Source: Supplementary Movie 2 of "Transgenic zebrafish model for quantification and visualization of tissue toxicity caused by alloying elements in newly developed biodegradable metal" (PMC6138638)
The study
The authors expose zebrafish embryos to chloride salts of five elements alloyed into biodegradable metals (magnesium, zinc, calcium, yttrium, aluminium). They examine blood vessels, heart, liver and nervous system in transgenic fluorescent lines, and test cultured heart, liver and endothelial cells in parallel.

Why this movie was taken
It is a heartbeat observation of one treatment group, a Tg(cmlc2:EGFP) embryo in 25 µM YCl3, at 72 hours post-fertilization (hpf). Embryos were put in the ion solutions from 6 hpf. The cardiac myosin light chain 2 promoter drives EGFP in cardiac tissue, so the green signal is the heart; the rest of the embryo is largely dark. There is a single fluorescence view, with no panels, printed clock or scale bar. The file has 83 frames; the frame interval and pixel size are not stated. An untreated control at the same age is in a separate movie (Supplementary Movie 1).

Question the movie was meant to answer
How does the heart look and beat at 72 hpf in an embryo kept in 25 µM YCl3?

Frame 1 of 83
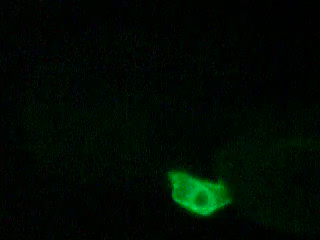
The labelled organ is the embryonic heart, a two-chambered pump whose cardiomyocytes express EGFP from the cmlc2 promoter; blood and the endocardial lining are unlabelled. In normal embryos, pacemaker cells at the venous inflow start each beat. The impulse crosses the thin-walled atrium, slows at the atrioventricular canal, then sweeps the thicker ventricle, so the chambers contract in sequence. Calcium entering through membrane channels triggers myosin to pull on actin. By 72 hpf, looping normally sets the chambers largely side by side.

The experiment asks whether a heart that formed and began beating in 25 µM yttrium has a normal shape and rhythm. Trivalent ions of this kind can block calcium channels in other preparations, so a weakened or slowed beat is plausible, but untested here.

In this frame the myocardium is present and continuous: strong EGFP forms a compact, tapered heart, and a bright wall rings a dark oval, probably a blood-filled lumen seen through muscle. A second, dimmer area lies beside it toward one tapered end, perhaps the other chamber overlapping in projection. The faint haze on the opposite side is probably yolk. I cannot yet assign atrium and ventricle confidently, and one frame cannot show the beat phase, rate or any yttrium effect.

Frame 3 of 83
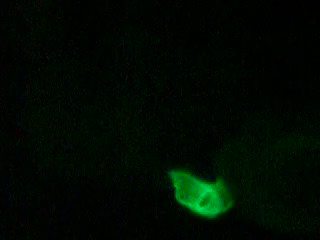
The heart is beating: within one frame step the myocardium reshapes, then changes little in the next, so a fast movement is followed by a slower phase or brief hold. The yolk-side muscle draws in, its roof dipping into a notch beside the bright ring and its outline going from angular to rounder, while the chamber on the side away from the yolk lengthens and becomes more evenly dim, as expected if blood is stretching and thinning its wall. The dark oval narrows to a slanted slit, and its ring moves toward the yolk.

Narrowing in one region beside widening in another suggests that contraction is not simultaneous throughout the heart. If the yolk-side part is the atrium, as is usual in side view, it has probably just emptied and the other chamber is the ventricle filling. The oval I called a lumen could instead be the atrioventricular canal, or a gap where the chambers overlap, so its narrowing alone does not prove that a chamber emptied. Cardiomyocytes in yttrium can therefore still contract, but rate and strength remain unknown.

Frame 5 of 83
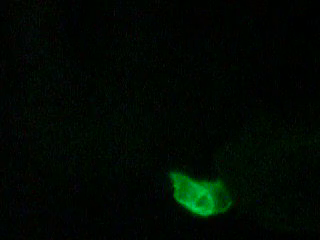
The beat is moving into its next phase: the yolk-side chamber is relaxing and filling while the opposite chamber empties. Over two frame steps the yolk-side muscle opens out into a broader, dimmer area bounded by a thin rim, as expected when blood stretches a thin wall and spreads its EGFP-labelled cardiomyocytes out. The whole picture, yolk haze included, also darkens at frame 4, so only the part of this dimming that exceeds the rest of the heart reports stretching; about a quarter remains. This supports calling it the atrium, refilling from the veins. The presumed ventricle becomes narrower and shorter as the bright ring shifts toward it, while its tapered end stays put, probably tethered at the outflow tract.

The slit reopens into a rounder, roughly triangular gap and travels with its ring. That fits the atrioventricular junction being pulled toward a contracting ventricle better than a chamber cavity emptying, although overlap of the two walls remains possible. The change is progressive rather than abrupt, so the chambers appear to alternate under yttrium; whether every atrial beat is followed by a ventricular one needs more cycles.

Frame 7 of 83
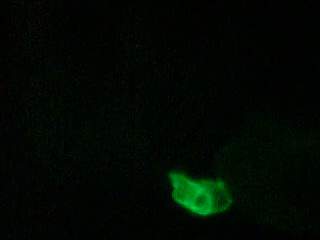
The atrium keeps filling while the ventricle sits near its smallest, so this looks like the end of ventricular contraction. Over two frame steps the atrial roof next to the ventricle rises and flattens, and the chamber's interior stays dim inside a thin rim. That fits venous blood stretching relaxed muscle, gradually and without a sudden jump.

The ventricle remains about a tenth narrower than when it was full in frame 2, but it hardly narrows further. The ring at the junction shifts slightly further toward it and its gap becomes a cleaner oval, while the ventricle's outer wall bulges in the same direction. During these two steps the chamber has therefore been displaced more than narrowed. A notch now separates this bulge from the tapered end, which looks a little broader. The outflow tract may be receiving ejected blood, although a slight twist of the heart would look similar. The yttrium-exposed atrium evidently relaxes and refills, and the ventricle evidently shortens; how much blood it ejects remains unproven.

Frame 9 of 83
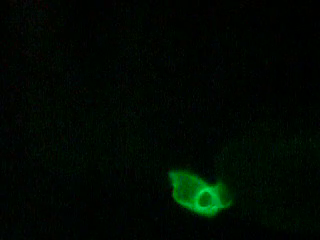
The atrium now contracts and the ventricle fills. The atrium moves first: its lower wall and rim draw in toward the junction, while the ventricle is only starting to widen. One frame step later the atrial roof has dropped, the ventricle's wall arches outward, its interior dims inside a thin rim and the notch beside the tapered end smooths away, as expected if atrial blood is stretching relaxed muscle. The far tip of the atrium barely moves, probably held at the venous inflow.

The junctional gap enlarges and rounds first; then its ring shifts back toward the atrium. That supports an atrioventricular canal seen nearly end-on and open to flow, though no blood cells are visible to prove it.

The heart in frame 1 was in a state between those of frames 8 and 9, so one beat takes about eight frames at most. The ventricle returns to the full size it had in frame 2. Alternating beats therefore continue in yttrium; the rate in real time cannot be derived.

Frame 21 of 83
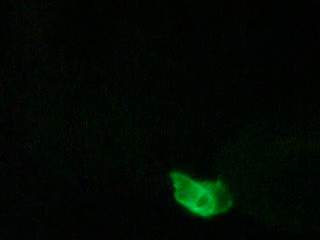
The heart completes a full beat, with one atrial contraction followed by one ventricular contraction, and returns close to its starting shape. That supports 1:1 conduction across the atrioventricular canal under 25 µM yttrium, at least for this beat. The atrium stays full and broad for about three frames while the ventricle is compact. It then empties within about two frames, and the ventricle stretches into a wide, dim chamber with a thin rim. The ventricle contracts more gradually over the next three or four frames as the atrium refills, and the current frame shows that contraction almost complete.

The junctional gap is widest and roundest as the atrium empties. It shuts to a slanted slit one frame later, while the ventricle is still nearly full, then partly reopens as the ventricle shortens. This strengthens its reading as the atrioventricular canal, and canal muscle tightening after the atrium and just ahead of the main ventricular contraction would give this order; overlapping walls could contribute.

Matching full-ventricle shapes are about eight frames apart. Neither chamber looks arrested, but without a frame interval or the control, a slowed or weakened beat cannot be excluded.

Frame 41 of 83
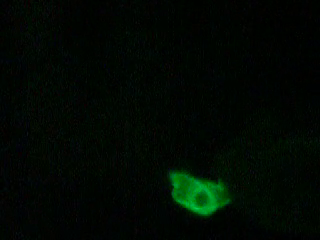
The yttrium-exposed heart repeats the same ordered beat with no visible drift: the current frame catches the atrium beginning to empty, its yolk-side wall drawn in, while the ventricle is only starting to fill and the junctional gap is wide and round. The heart was in a similar, slightly later state eight frames ago, and in a similar one around frame 8, so slightly more than eight frames per beat holds over four beats. This suggests steady pacemaker firing, with each atrial beat followed by a ventricular one throughout these cycles.

The ventricle is broadest just after atrial emptying, then narrows by about 15% over roughly four frames as the atrium slowly refills. The atrium's discharge is the faster step, taking about two frames, with most of the shape change in one.

Both chambers keep similar extents and EGFP brightness, so there is no sign of progressive dilation or failure over this short recording. Fluid around the heart would be unlabelled, so oedema cannot be judged.

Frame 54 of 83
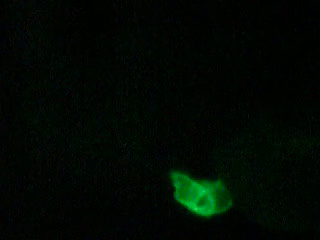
The yttrium-exposed heart keeps its ordered beat: the ventricle is now near the end of its contraction while the atrium has largely refilled, so the yolk-side chamber is broad and dim inside a thin rim and the atrioventricular gap, narrowest two frames ago, is small and slanted. The heart held almost this same shape eight frames earlier, and its frame 41 state also recurred after a little over eight frames, so beat length has not visibly drifted.

In the latest beat the atrium collapsed mainly in one frame step and shrank to a narrow wedge in the next, while the ventricle widened and dimmed. The junctional ring was brightest and roundest partway through this emptying, probably because shortening canal and atrial muscle concentrates the EGFP, though rotation could contribute.

The ventricular outer wall moves only modestly, yet the chamber is about 15% narrower than when full and the junction has been drawn toward its outer wall. Much of the shortening therefore appears as movement of the junction and the ventricle's inner border, so a quiet outer wall is not by itself evidence of a weak beat. Only comparison with the control could test strength.

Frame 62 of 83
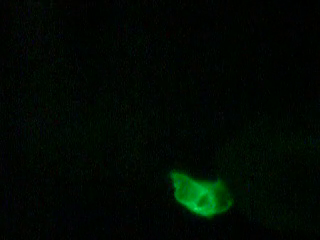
The yttrium-exposed heart completes another ordered beat and returns almost to where it started, with no lasting change in chamber size or EGFP brightness. The atrium fills and then tenses, its wall brightening in patches. Most of its collapse to a narrow wedge takes one frame step, while the ventricle widens and dims as blood stretches its muscle. The ventricle stays near its fullest for about one more frame, then contracts more slowly over the next three as the atrium refills. This asymmetry fits a thin atrium discharging quickly through an open canal: the junctional ring is roundest and brightest just as the atrium empties, then narrows to a slanted slit before most of the ventricular contraction.

The current frame falls slightly earlier in the cycle than its counterpart eight frames ago, with the junction not yet drawn as far toward the ventricle and the atrium less filled. The beat is therefore probably slightly longer than eight frames, a difference too small to call slowing. Pacemaking and atrioventricular conduction appear preserved in this beat, but contractile strength relative to the control remains untested.

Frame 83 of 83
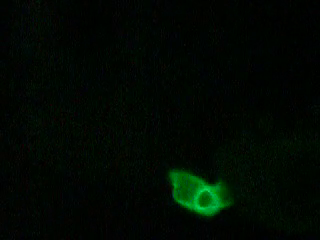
The yttrium-exposed heart ends the recording just after an atrial contraction, with the ventricle freshly filled. The atrium was broad and thin-rimmed two frames earlier; one frame earlier its wall had brightened and its lower edge had drawn in, and it has now collapsed to a narrow wedge beside the yolk. The ventricle's interior is wide and dim, as expected of relaxed muscle stretched by atrial blood. In the preceding beat, the junctional gap closed to a slit while the ventricle was still nearly full; the ventricle then became more compact and brighter over about three frames. The atrium refilled gradually and stayed broad until this next collapse. That order fits an impulse delayed at the atrioventricular canal before it activates the ventricle.

The collapse spans about two frame steps, with the larger change in the second. The heart was in nearly this state eight frames ago, and the similar state at frame 42 fits beats slightly longer than eight frames.

The beats followed show preserved rhythm and chamber coordination in 25 µM yttrium, without visible dilation. Whether rate, strength or shape differs from the control remains unresolved here.

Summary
The heart is a two-chambered pump. In normal embryos, each impulse starts at the venous inflow, crosses the atrium, is delayed at the atrioventricular canal, then activates the ventricle (slow spread across the canal: PMC4161048). Here, EGFP-labelled cardiomyocytes contracted in that order: the probable atrium, beside the yolk, emptied over about two frames as the presumed ventricle widened and dimmed (frames 9 and 83). The ventricle then narrowed by about 15% over roughly four frames while the atrium refilled into a broad, thin-rimmed chamber (frames 5, 21 and 54).

The kymograph, crossing the atrial side of the junction, shows a brief edge retraction near frames 8, 16, 24, 33, 41, 49, 58, 66, 74 and 82. The beat lasts about 8.2 frames and varies by only about a tenth of a frame, so pacemaking was steady. Ventricular width, followed separately, narrows once after each of ten atrial contractions. Chamber size shows no drift; a single darkening at frame 4 affects the whole picture and is not cardiac.

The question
This movie answers the question partly. At 72 hpf in 25 µM YCl3, the heart has continuous myocardium, two distinguishable chambers and a regular, coordinated beat. Frames 5, 54 and 83 show opposite chamber phases. All ten completed cycles support 1:1 conduction, without arrest or a dropped beat in either chamber.

The heart rate in beats per minute, ejected volume and blood flow cannot be determined, and oedema is unlabelled. The matched control beats every 6.8 frames and the control of the aluminium series every 7.45. If all movies share a frame interval, which is not stated, this heart beats more slowly than both. With one embryo per movie, that cannot be assigned to yttrium.

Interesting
First, the junctional ring brightens and rounds as the atrium empties (frame 83), then shuts to a slit while the ventricle is still nearly full and partly reopens as the ventricle shortens. It may be canal muscle seen nearly end-on, tightening between the two chamber beats. I am moderately confident of that cause; overlapping walls or rotation could look similar. Fast light-sheet imaging with an endocardial label and red blood cells would test this.

Second, the ventricle's outer wall moves little, but the junction swings to and fro each beat by nearly a tenth of the heart's length: toward the atrium as the atrium empties, toward the ventricle as the ventricle contracts. Much ventricular shortening is therefore carried by the junction, so a quiet outer wall does not show weakness. The swing also probably explains why the kymograph region brightens just after its edge retracts: junctional muscle moves into the line. Fractional shortening should be measured in matched views of controls and a dose series.

Third, the chambers are arranged differently from the controls in these movies. In both 72 hpf controls the refilled atrium lies largely over the ventricle, whereas here much of it extends beyond the ventricle toward the yolk. Incomplete looping could do this, but so could a slightly rotated embryo, so confidence is low. Three-dimensional imaging of several embryos per group would separate these, and would show whether slower beating and less overlap occur together. Lanthanum, a related trivalent ion, is used as a calcium-channel blocker (PMC6027234), and the early zebrafish heartbeat is calcium-driven (PMC4161048), so a slowed beat would be plausible, though no calcium was measured here.

